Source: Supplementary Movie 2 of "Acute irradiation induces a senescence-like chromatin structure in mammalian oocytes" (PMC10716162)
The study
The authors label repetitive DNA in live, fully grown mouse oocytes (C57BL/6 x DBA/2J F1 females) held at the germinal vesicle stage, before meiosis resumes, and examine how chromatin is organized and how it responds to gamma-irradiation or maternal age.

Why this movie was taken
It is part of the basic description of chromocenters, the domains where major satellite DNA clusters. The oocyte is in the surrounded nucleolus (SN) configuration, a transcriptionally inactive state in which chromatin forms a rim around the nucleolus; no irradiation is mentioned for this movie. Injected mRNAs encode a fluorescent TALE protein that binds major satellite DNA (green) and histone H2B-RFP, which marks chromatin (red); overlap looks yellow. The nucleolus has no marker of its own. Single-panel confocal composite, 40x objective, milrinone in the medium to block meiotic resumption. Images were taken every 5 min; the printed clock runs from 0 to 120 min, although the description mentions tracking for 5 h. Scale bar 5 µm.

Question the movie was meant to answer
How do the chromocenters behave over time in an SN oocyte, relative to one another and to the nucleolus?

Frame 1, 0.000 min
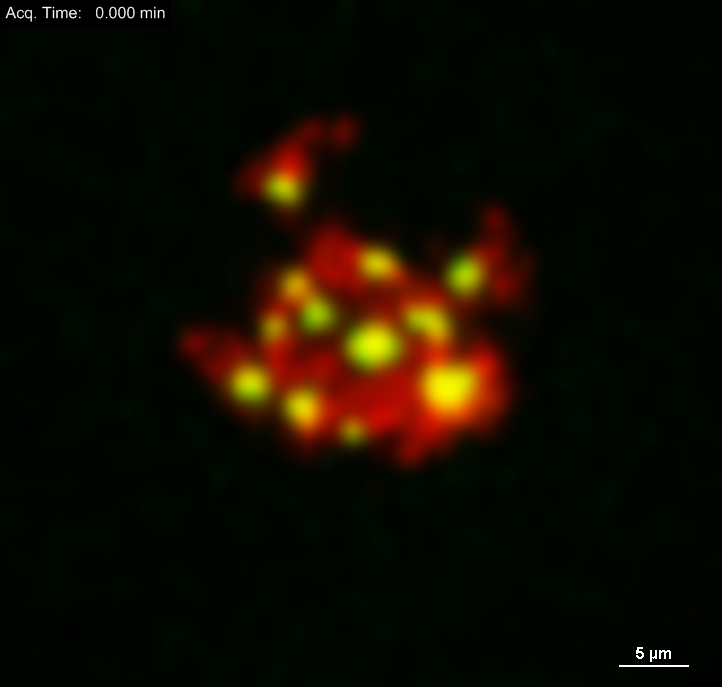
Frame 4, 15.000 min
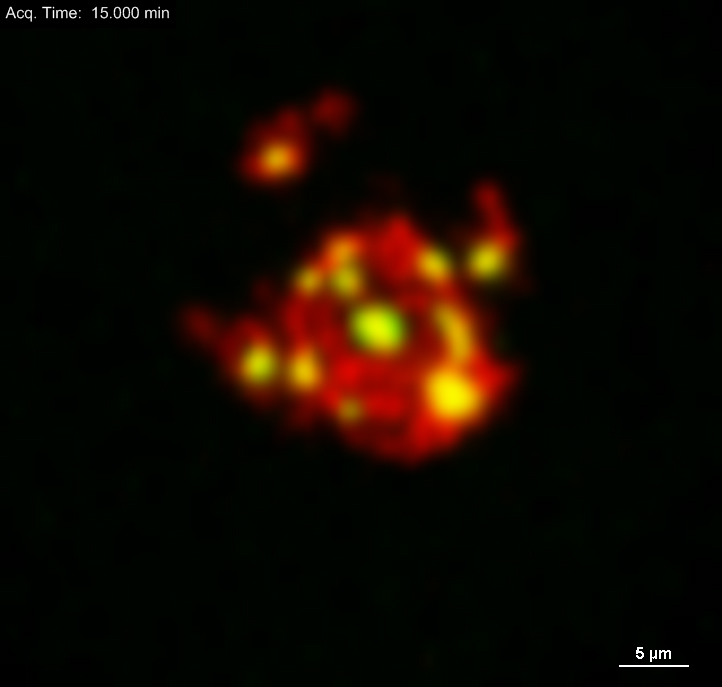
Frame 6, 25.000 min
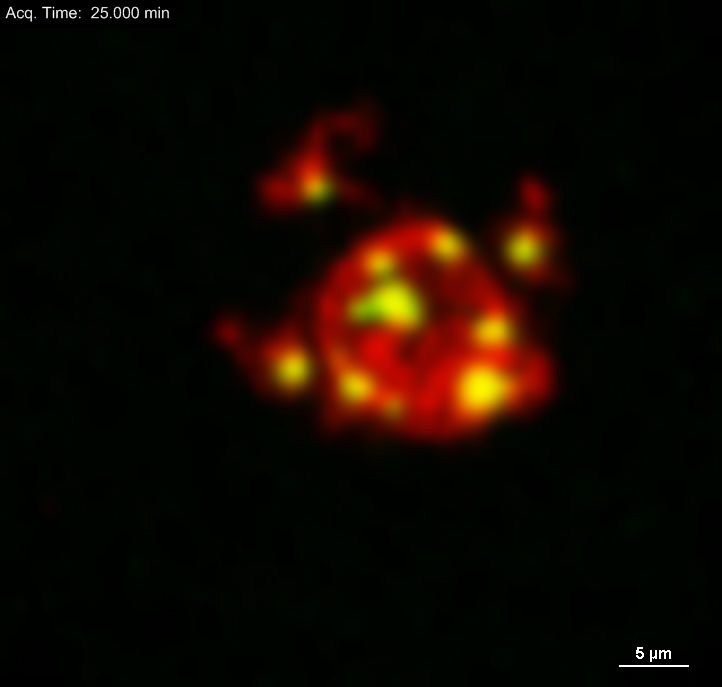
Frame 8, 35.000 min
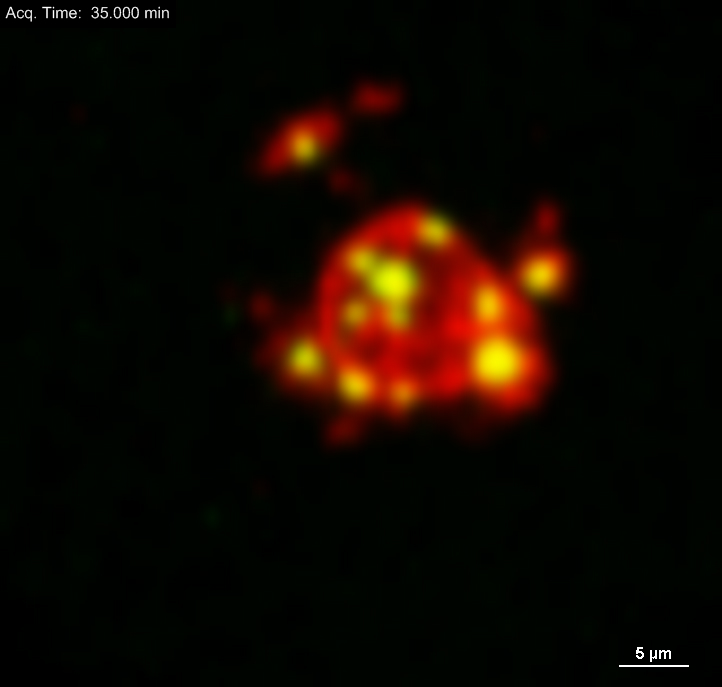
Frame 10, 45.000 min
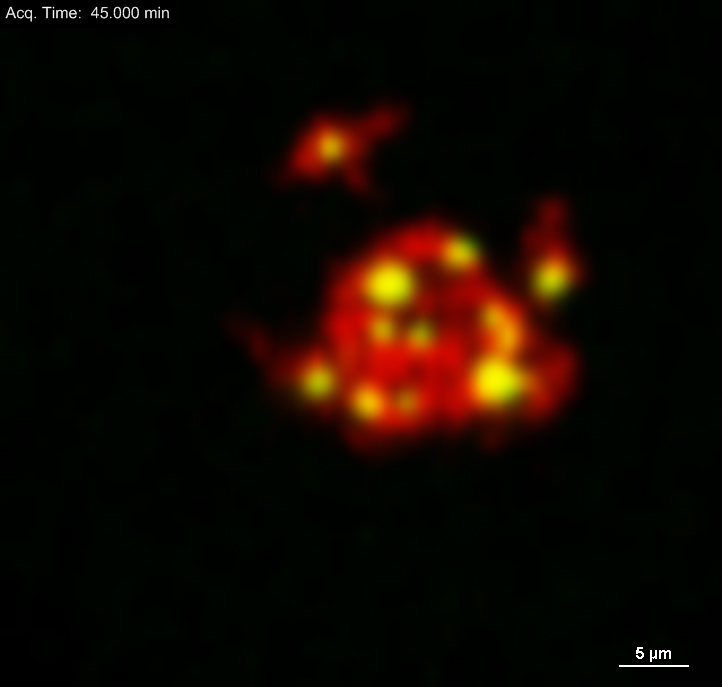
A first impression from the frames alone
Two small chromocenters behave as a lasting couple, so many face 'contacts' may be the large domain sliding past them. Seen: the notes treat the small face foci as separate partners that join and leave the large domain. Across the contact sheets, a small face focus or lobe and the left-rim focus stay about 2 to 3.6 µm apart by eye in nearly every frame where both resolve (not 25 or 75 min), with their axis close to horizontal even while the rim turns. The large face domain moves much more relative to them: below and right at 15 min, above at 45 to 60 min, level at 95 min, below at 105 min. Established: homologs in diplotene oocytes remain joined by chiasmata. Inference: the two foci share a chromatin link, perhaps the two centromere ends of one bivalent or neighbours in one perinucleolar patch, and the large domain is the mobile partner. This changes the reading of repeated contacts as independent encounters. Caveat: identities are assigned by proximity at 5-min intervals.

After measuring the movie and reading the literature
Chromocenter "contacts" may come from a rocking nucleolus
In one mouse egg cell the small DNA clusters on the nucleolus keep nearly fixed places, like spots on a ball, and as the ball rocks, clusters that probably sit on its front and back pass over each other in the image and can look as if they meet and part.

The first reader saw two small chromocenters that stay together while a large one moves around them. The tracks confirm this in the one oocyte filmed. The small face focus (S) and its left-rim neighbour (N) stay 2.3-3.5 µm apart, SD 0.33 µm, nearly horizontal, in the 20 of 25 frames where both resolve; the large domain (D) turns widely around S. In the other five frames D covers the place where S should be.

The pair is not clearly special. Other neighbours are almost as steady, with overlapping intervals, and pairs 11-12 µm apart across the rim are steadier. This points to one shell rather than one linked couple.

With rim foci aligned in the image plane, S and N still move together and D moves the opposite way, as the front and back of a rocking ball would. A rigid 3D body free to tilt, fitted to nine perinucleolar foci, cuts the error from 1.23 to 0.36 µm for S and from 1.34 to 0.39 for D. It predicts held-out foci better in eight of nine cases, and geometry from the first half predicts the second (S 0.43 against 1.16 µm for a flat model, D 0.38 against 1.06). Three of three foci off the nucleolus gain nothing. The points fall near a 6 µm sphere that was not imposed, S and D about 10 µm apart; 2-4 µm fits much worse.

So contacts need not be independent encounters, as the reader said, but D need not slide and no S-N link is needed.

Against: S and D residuals still correlate at +0.79 after the fit, D misses by 0.94 µm when held out, its depth is uncertain by 1-3 µm, and the small S-N changes are not predicted. A pixel test of overlap was uninformative. No z-stack was available, so front/back placement is inferred. Labels were set by hand.

Repeat: partial in one of two other SN movies. Irradiated Movie 7 gains (0.84 against 1.23, nominal scale); control Movie 6 is undecided (0.93 against 1.02). I make no claim for SN oocytes in general, nor about the radiation effect.

The source paper cites this movie for fusion, splitting and mobility. Figs 1 and 3 plot no pair distances, and no nucleolus-motion correction was found. Nucleolus mobility under cytoplasmic forces is known; shell rocking as a source of apparent contacts was not found. The cause of the rocking is untested.

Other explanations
1. S and N joined by their own link (two centromere ends of one bivalent). FOR: S-N is the steadiest short pair. AGAINST: its SD overlaps other neighbours; S-N residuals after the rigid fit show no shared motion (r=-0.25); the source paper finds that small chromocenters hold one whole bivalent with fused centromeres, though it shows this mainly in NSN oocytes. About 5-10% as the needed explanation; a link cannot be excluded.
2. D slides over the same face and truly touches S. FOR: the projection looks so; residual S-D correlation +0.79; additive overlap in pixels (uninformative by its controls). AGAINST: an S-D distance of 2-4 µm fits much worse; D follows the same rotations as the rim. About 10%.
3. Wrong labels or chance neighbours. FOR: hand linking at 5-min steps. AGAINST: continuity, and first-half geometry predicting the second half. About 5%.
4. Drift or in-plane rotation alone. AGAINST: the planar rigid model leaves 0.85-1.34 µm for N, S, D.

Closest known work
PMC9424315 (opened by passages), the nearest on mechanism: cytoplasmic forces agitate the mouse oocyte nucleus and enhance nucleolus mobility. Same: the nucleolus moves as a body. Differs: the passages read give no rotation of the chromatin shell and no chromocenter tracks.
PMC10716162 (source, opened by passages), same movie: read as fusion, splitting and chromocenter mobility; rigid rotation not tested in passages read.
PMC4016838 (opened, searched for rotation and movement): SN/NSN chromatin time-lapse; no rotation passage returned.
PMC11503394, PMC10380668, PMC7348780 (abstracts only): reviews of the chromatin shell as one structure.
What is left as new: that apparent contacts of attached chromocenters in this oocyte fit parallax on a rocking shell. Eight title-and-abstract searches of open papers found no such report.

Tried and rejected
- Additive versus maximum overlap as a depth test: additive better in 12 of 12 S-D frames but also in nearly all control frames; smoothing hides the signal; uninformative.
- Forcing the depth difference of S and D by coordinate: void, because the template can rotate freely; replaced by the 3D distance profile.
- 'Variance explained' and 'minus translation' values in a check depend on an arbitrary origin and are not used.
- D area and peak show no clear change when S is hidden; does not separate overlap from merging.
- Movies 6 and 7: hand links, assumed scale (5.5 px/µm), so only error ratios matter. In Movie 7 foci A and R may not be nucleolar, which weakens the test; in Movie 6 focus Lf was predicted worse in 3D (0.75 against 0.67).

